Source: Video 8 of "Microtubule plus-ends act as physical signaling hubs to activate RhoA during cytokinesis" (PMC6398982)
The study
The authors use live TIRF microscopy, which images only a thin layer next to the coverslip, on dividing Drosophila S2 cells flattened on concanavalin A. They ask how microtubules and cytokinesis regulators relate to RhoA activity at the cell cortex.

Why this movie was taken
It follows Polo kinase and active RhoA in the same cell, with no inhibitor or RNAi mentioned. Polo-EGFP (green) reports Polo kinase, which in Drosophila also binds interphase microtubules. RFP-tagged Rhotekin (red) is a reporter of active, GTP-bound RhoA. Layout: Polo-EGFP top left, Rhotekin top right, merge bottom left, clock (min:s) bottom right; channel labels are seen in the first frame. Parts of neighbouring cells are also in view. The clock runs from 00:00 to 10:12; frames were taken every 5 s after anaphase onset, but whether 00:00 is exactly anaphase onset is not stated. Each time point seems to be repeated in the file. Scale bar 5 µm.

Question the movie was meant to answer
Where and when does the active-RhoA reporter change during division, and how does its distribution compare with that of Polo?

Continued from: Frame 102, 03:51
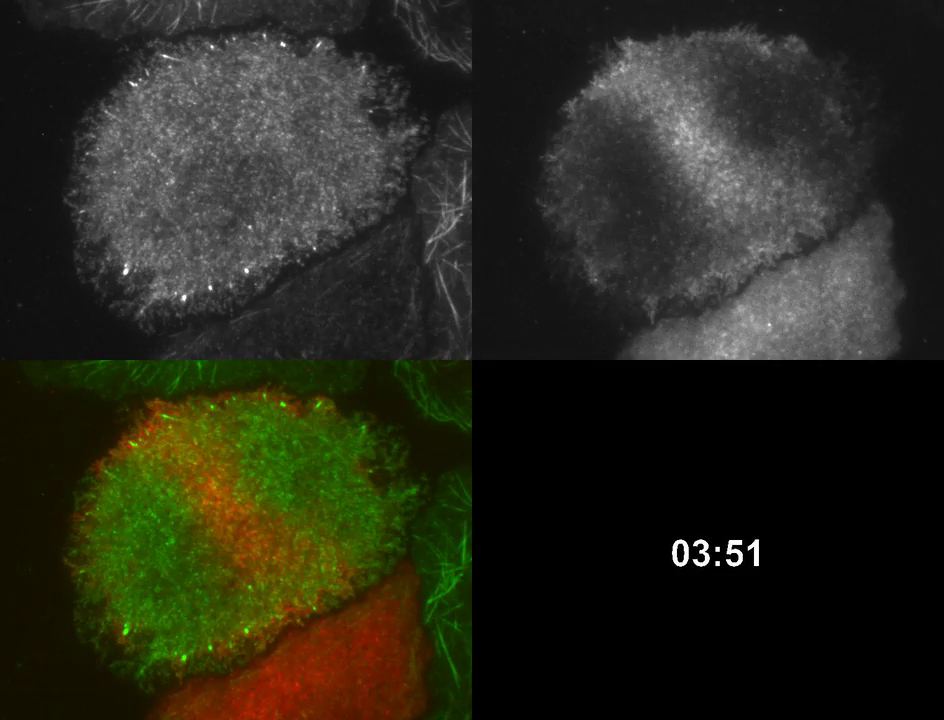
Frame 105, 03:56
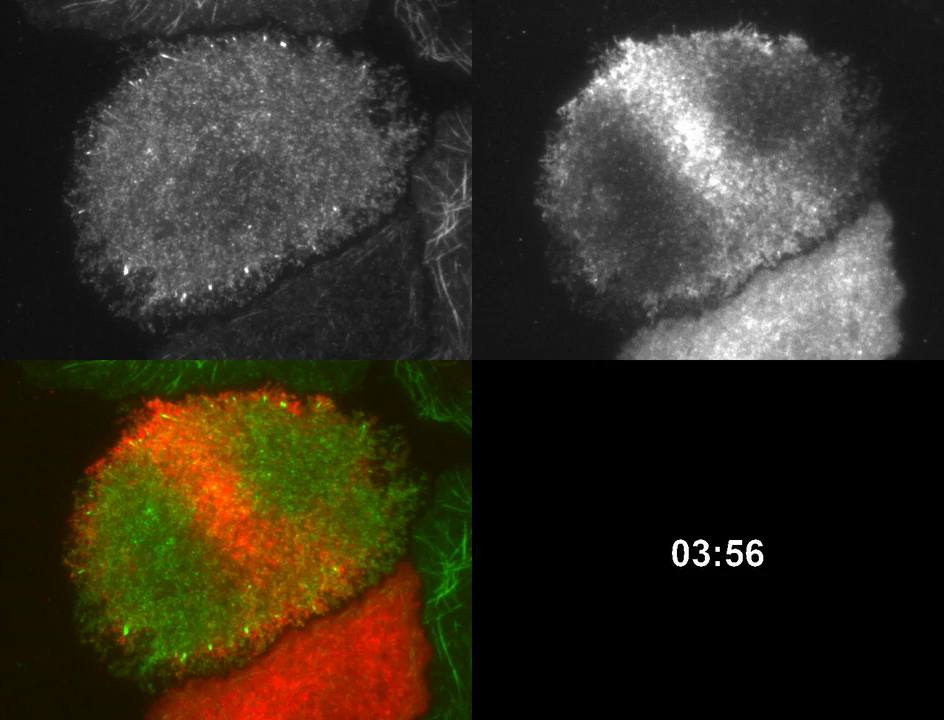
The cell keeps its RhoA activity in the same oblique belt over these 5 s. The strong Rhotekin rise is not a burst of GEF activity, because the non-dividing neighbour and both quiet polar domains brighten too, reversing the dip at 03:51. The belt's boundaries do not move. Its upper half is still the densest part and its lower half still fans out toward the edge facing the neighbour, so RhoA activation remains lopsided along the probable furrow. The brighter frame also shows modest Rhotekin around the outer margin of the older polar domain, so RhoA inactivation at that pole is probably incomplete at the cell edge.

Polo contacts keep turning over: a bright spot on the margin near the belt's upper end has faded and some lower-edge spots weaken, while a short streak just inside the upper margin and other lower-edge spots persist. Polo's overall level is steady, so these are local changes. The mix of fleeting and longer-lived contacts fits dynamic microtubule tips, and the belt still has no matching Polo.

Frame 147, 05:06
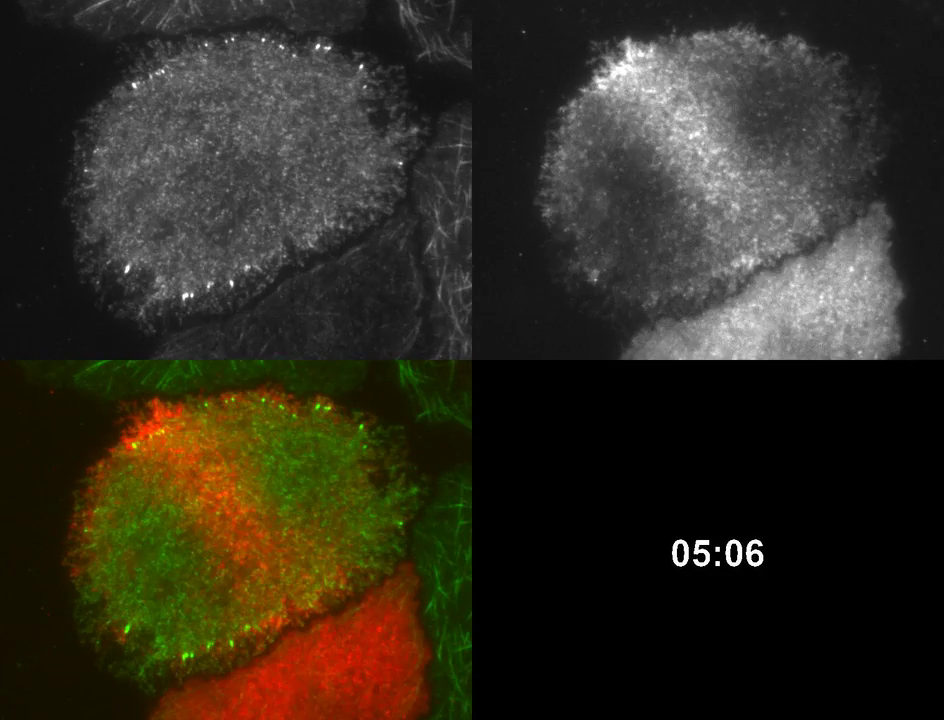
The cell is shifting the balance of its RhoA activity from the middle of the belt toward the equatorial margin, and that margin is starting to pull in. The belt's core loses Rhotekin gradually, and more than the non-dividing neighbour does, while the margin at its upper end stays bright and remains the strongest site. RhoA turnover probably now exceeds activation over the central basal cortex, with a GEF such as Pebble still sustaining the edge. Rhotekin patches along the upper polar margin fade too, so inactivation there is spreading to the rim.

Polo spots become more numerous and distinct around much of the margin, with a brief inward streak near the belt's upper end around 04:31. There the spots and the Polo-rich cell body behind them have moved about 0.7–1 µm inward by 05:06, leaving a thin fringe outside, while the free margin of the older polar domain has not moved. This is probably early RhoA-driven contraction of the equatorial edge, with adherent membrane left behind, although peeling out of the TIRF layer would look similar. The older polar margin has few Polo spots and little Rhotekin. The upper polar margin has many, with only intermediate Rhotekin, so probable microtubule-tip Polo is not sufficient for strong RhoA activity.

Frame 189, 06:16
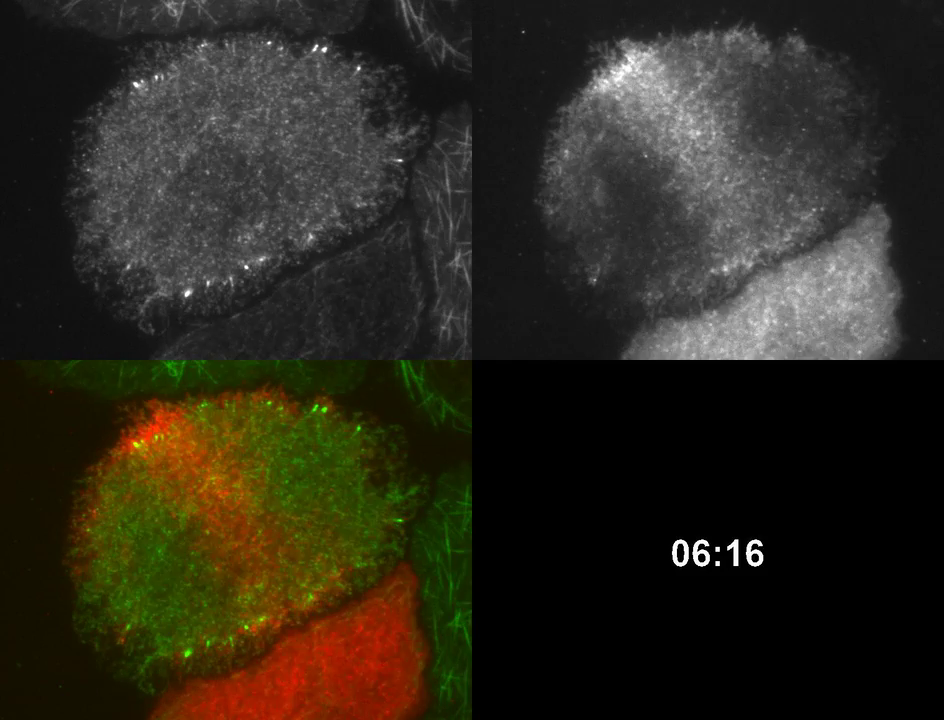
The cell keeps withdrawing RhoA activity from the basal part of the belt while sustaining it at the equatorial rim. The loss is gradual: the middle and lower belt lose about a quarter of their Rhotekin, with the lower half sparse by 06:16, while the non-dividing neighbour loses about an eighth. The upper margin stays strongest and falls no faster than the neighbour, and a thin Rhotekin-rich rim also persists on the edge facing the neighbour, so both ends of the probable furrow still hold activity. GAP-driven inactivation probably now exceeds GEF input over the central cortex, with Pebble sustained at the rim.

The equatorial edge keeps pulling in: by 06:16 the Polo-rich cell body at the upper rim is about 1 µm inside its starting position, and parts of the edge facing the neighbour have withdrawn by a similar distance, leaving a thin adherent fringe. The free margin of the older polar domain stays put. Polo spots ride inward with this edge, and a cluster beside the RhoA-rich upper rim strengthens around 05:51 and persists, while a bright spot on the older polar margin disappears by 06:16. Longer-lived contacts at the equator might help maintain RhoA there, but other spots also endure on the upper polar margin.

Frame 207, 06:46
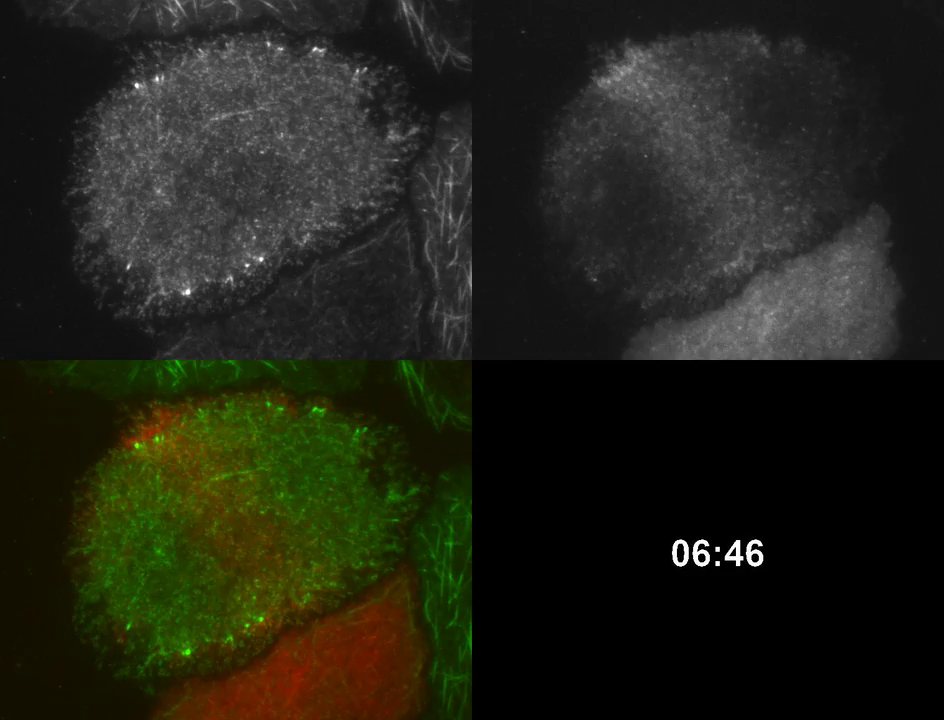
The cell is now bringing Polo-decorated microtubules to the basal cortex over the belt itself, the first clear Polo line seen there away from the margin. The line shows by about 06:26, becomes longer and clearer by 06:41, and persists at 06:46. It runs across the belt's upper half toward the upper polar domain, roughly along the expected pole-to-equator axis. It is probably one microtubule or a small bundle growing or settling into the TIRF layer. Polo's overall level does not rise with it.

Rhotekin does not jump where the line lies, and the belt was active for minutes before it arrived. The upper half of the belt instead loses about a sixth of its Rhotekin relative to the non-dividing neighbour during these 30 s, while the lower half changes little. Polo here therefore cannot have started RhoA activity and does not visibly raise it. The sharp final Rhotekin drop is mostly imaging, because the neighbour dims strongly too. The Polo-rich cell body at the upper rim stays withdrawn, now about 1–1.4 µm inside its starting position, so the equatorial edge is still slowly pulling in.

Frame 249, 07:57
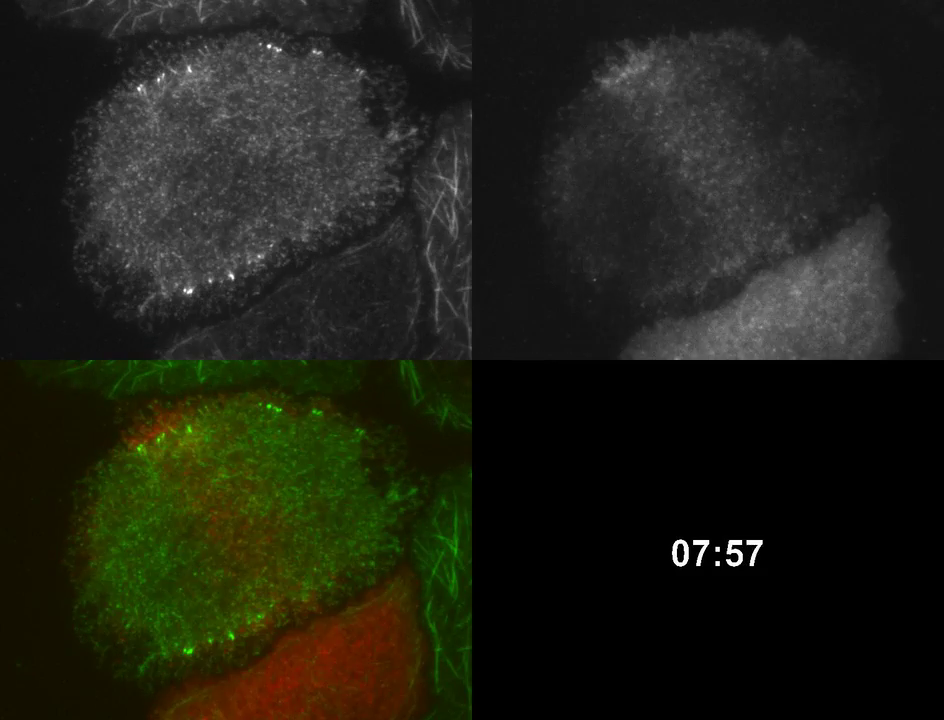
The cell loses the steady Polo-decorated microtubule over the belt while its RhoA zone persists there. The line is still present at 07:01, not clear at 07:06, returns faintly at about 07:11–07:16, and afterwards leaves only short fragments, with no clear line at 07:57. It is probably shortening and regrowing, or moving in and out of the TIRF layer. The belt keeps its path and its two quiet polar flanks throughout, so this Polo contact does not seem to be what maintains RhoA activity.

The repeated Rhotekin rises and falls are mostly imaging, since the non-dividing neighbour follows them. It is about equally bright at 06:46 and 07:57, yet the belt and its upper rim are modestly weaker at 07:57, so some slow net RhoA inactivation probably continues, GAPs slightly outpacing Pebble. The upper rim remains the strongest site.

Several Polo spots line up just inside that rim, carried there as the edge pulls in: tracked spots now lie about 1.3–2 µm inside their early positions. Those on the edge facing the neighbour have moved in by about 1.2 µm, while the free margin of the older polar domain still has not moved. Spots also endure on the upper polar margin, where Rhotekin is only intermediate.

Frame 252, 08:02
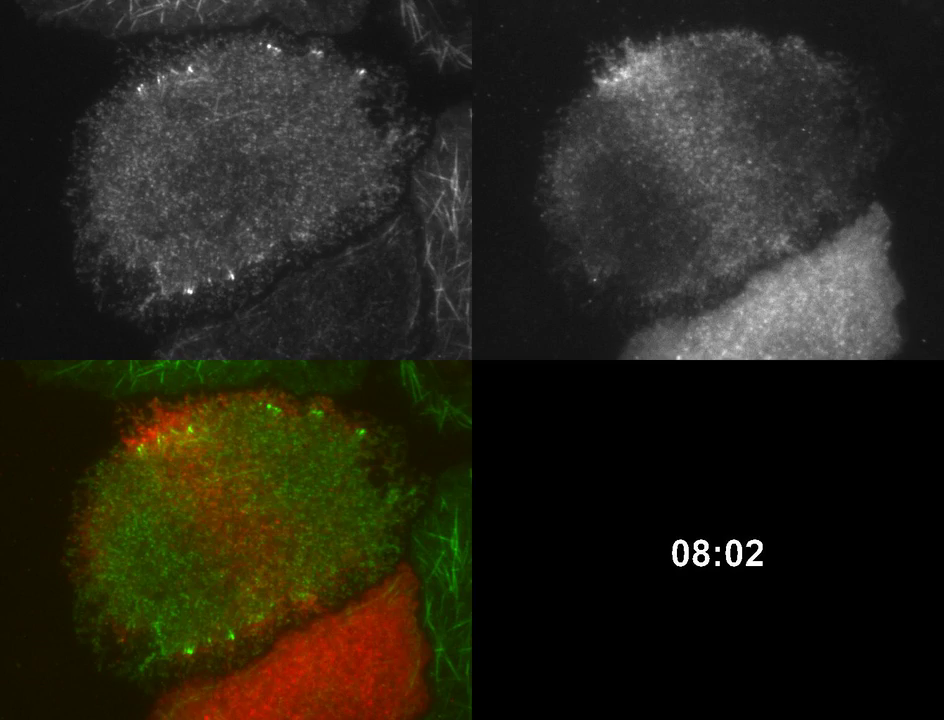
The cell holds its RhoA activity in the same belt, while a faint Polo-decorated line appears again over the belt's upper half. The line was not evident at 07:57. It is short and slightly curved, running toward the upper polar domain, so a microtubule is probably growing or dropping back into the TIRF layer. Such repeated visits suggest that microtubules stay close above this cortex, so the earlier loss need not have removed all Polo input there. A single faint frame leaves this tentative.

The Rhotekin rise is not a burst of GEF activity, because the non-dividing neighbour brightens strongly too. The belt keeps its path between the two quiet domains, strongest at the upper rim. Modest Rhotekin around both polar margins shows that inactivation is still incomplete there.

Polo spots persist inside the upper equatorial rim and on the opposite edge, while one on the upper polar margin strengthens where Rhotekin is lower than at the equator. The withdrawn equatorial edge does not visibly move further in these 5 s.

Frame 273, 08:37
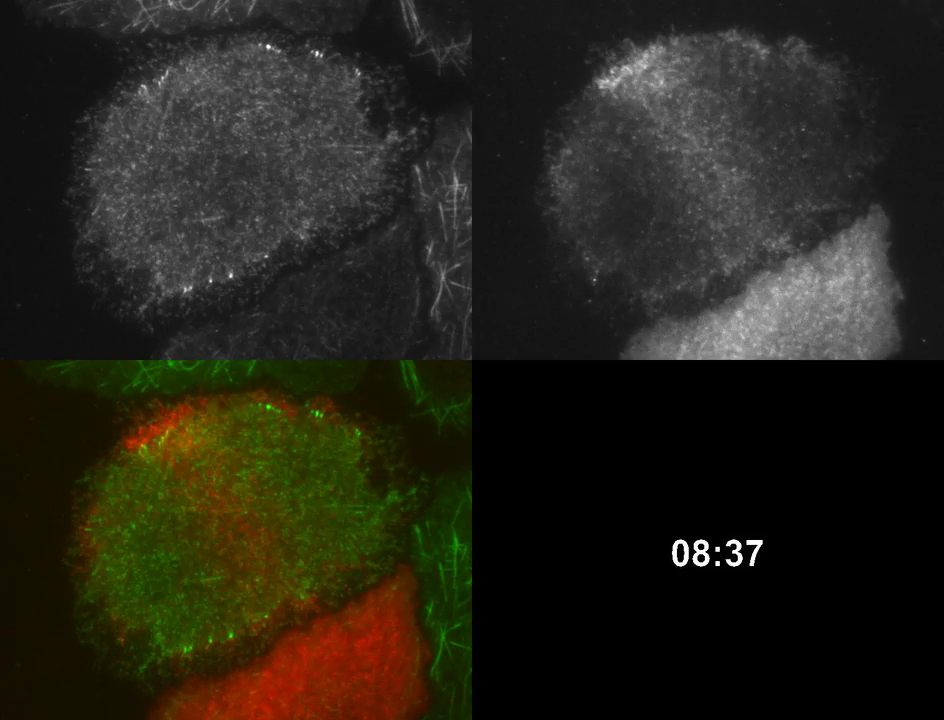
The cell is bringing more Polo-decorated microtubules down to its basal cortex, now at several sites rather than one. By 08:37 short, straight Polo lines are distinct in both polar domains, including one pointing toward the far polar edge, and short streaks lie just inside the upper equatorial rim. Most stand out only in the last 10 s, so slightly sharper focus may reveal some that were already there. The faint curved line seen at 08:02 is no longer clear, which fits brief, dynamic contacts. The new lines are not confined to the equator, so Polo-decorated microtubules alone still do not define where RhoA is active.

RhoA activity stays highest at the upper rim and the belt beneath it. The lower belt is fainter, but the non-dividing neighbour also dims somewhat, so only a small real loss is likely, probably GAPs still outpacing Pebble there. Polo spots on the opposite edge weaken and shift, while those on the upper polar margin persist. The Polo-rich edge beside the belt's lower end is now also clearly withdrawing, by about 0.6–1 µm in total, so both ends of the belt are pulling in.

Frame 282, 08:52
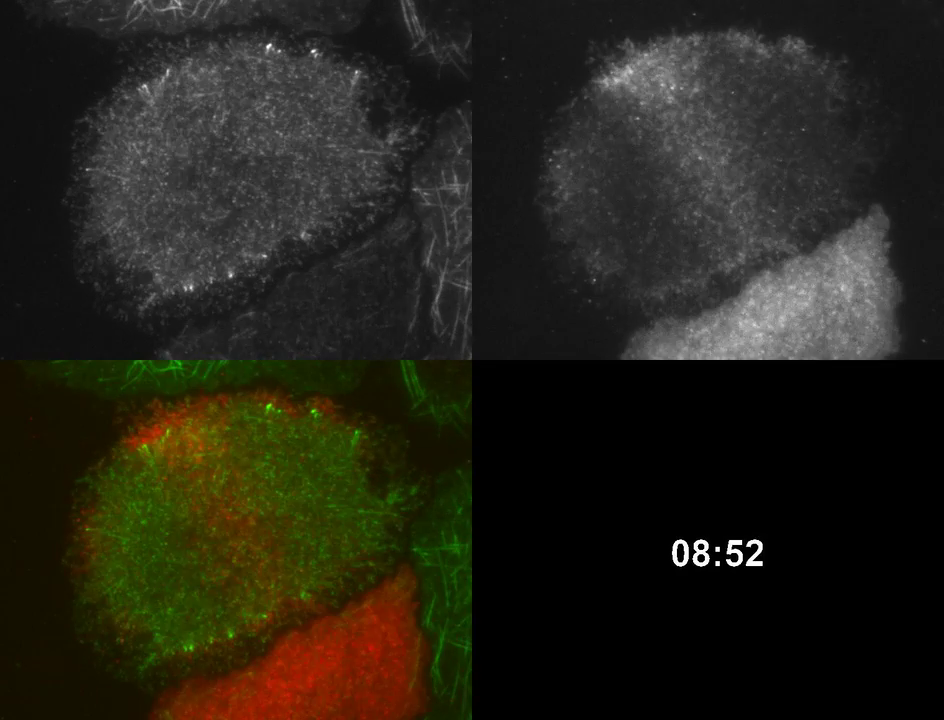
The cell keeps RhoA active along the same oblique belt, but its strongest site, the upper equatorial rim, seems to weaken slightly. The dip and recovery of Rhotekin are mostly imaging, because the non-dividing neighbour follows them. That neighbour ends at least as bright as at 08:37, yet the outermost rim is duller while the belt just inside it loses less. The outermost strip is the thin fringe left as the Polo-rich cell body pulled in, so RhoA is probably fading on membrane that has lost contact with the contracting edge. GAPs outpacing Pebble across the rim could look the same, and 15 s is short.

Polo streaks just inside that rim become longer and more distinct, probably as microtubules lie further along the basal cortex. Their arrival is not matched by a local RhoA rise. A spot on the upper polar margin also gains a tail, and faint lines still point toward the far polar edge, whereas the short line in the older polar domain is lost by 08:42. These contacts therefore remain dynamic and not exclusive to the equator. The equatorial edge stays withdrawn, with no measurable further step in 15 s.

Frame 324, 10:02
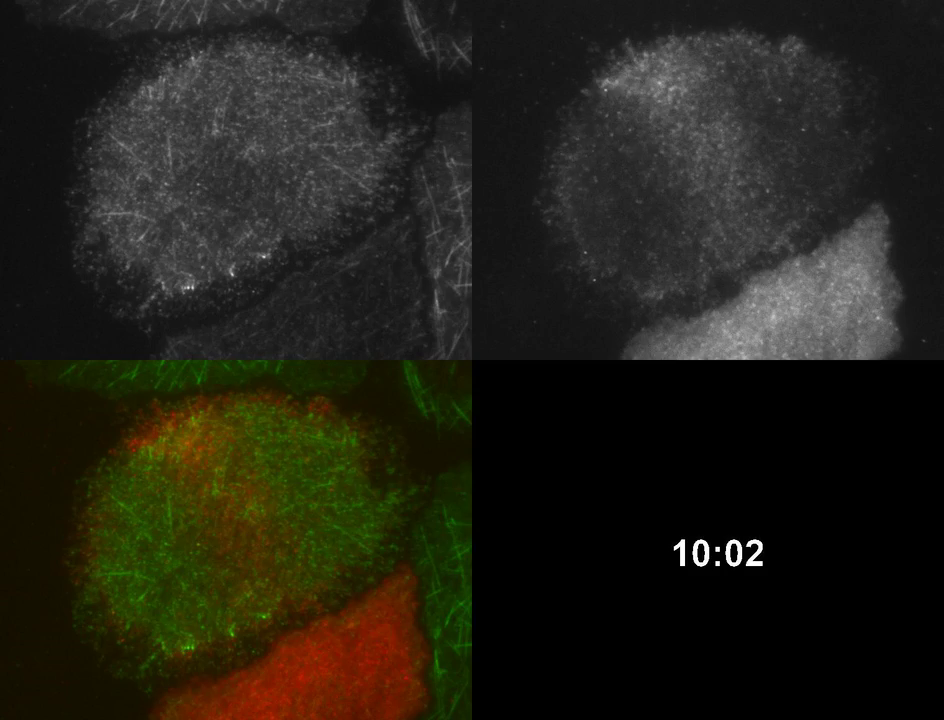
The cell is probably moving Polo from microtubule tips toward an interphase-like distribution along the lattice. Straight Polo lines become more numerous and by 10:02 fan out in both polar domains like two regrowing asters, while the bright spots on the upper polar margin dwindle and are nearly gone. In fly cells Polo binds microtubules through Map205, an interaction restored at mitotic exit when PP2A-Tws removes the Cdk phosphorylation (PMC11682627), so falling Cdk activity could drive this switch. Microtubules in the neighbours do not become sharper over this interval, so better focus is unlikely to explain it.

Tip-like Polo now persists mainly along the edge facing the neighbour, including near the belt's lower end. The streaks inside the upper equatorial rim last through 09:47 but are faint by 10:02.

A short Polo line lies over the belt's upper half from 09:37 to 10:02 without a clear local Rhotekin rise. RhoA activity holds the same belt, but the outer upper fringe dulls further while the neighbour stays similarly bright. The Polo-rich cell body now lies about 2 µm inside its early position at the upper rim and 1.2–1.7 µm along the edge facing the neighbour, against about 0.6–1 µm on the upper polar margin and none at the free margin of the older pole. Contraction is thus strongest at the equatorial edges.

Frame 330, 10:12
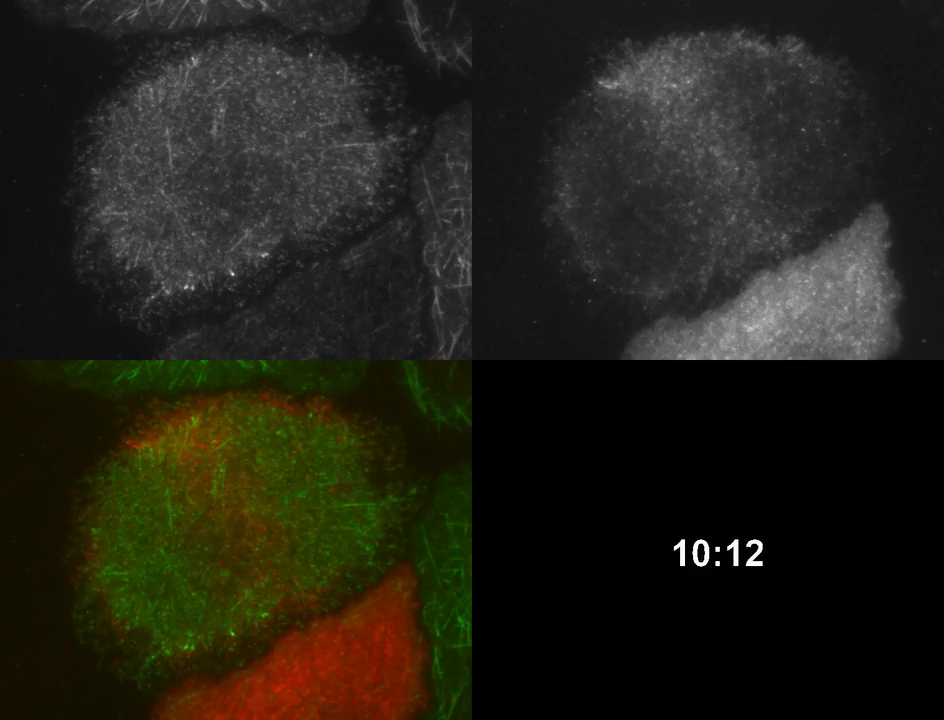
The cell ends the movie with RhoA still active along the same oblique belt between two quiet polar domains. Rhotekin dims slightly along the belt over these 10 s, but the non-dividing neighbour changes little and the signal looks grainier, so a small loss cannot be separated from a focus shift. The equatorial edges remain withdrawn, with a thin fringe of adherent membrane outside them. The probable furrow has thus begun to pull in by about 2 µm but is far from dividing the cell at its base, and any deeper furrow lies above the TIRF layer.

Individual Polo-decorated microtubules still turn over: one long line in the older polar domain is lost by 10:12, while another there, one pointing toward the far polar edge and the short line over the belt persist. Tip-like spots remain along the edge facing the neighbour. Streaks inside the upper equatorial rim are visible again, so their fading at 10:02 was not a lasting loss.

Overall, RhoA activity formed a belt before Polo lines appeared over it, and Polo also reached polar cortex that stayed quiet. Polo in this layer therefore does not by itself specify the central belt. At the margin the link is closer: Polo tips and RhoA activity occupy largely the same stretches of edge, and those at the equator are the ones that pull in most.

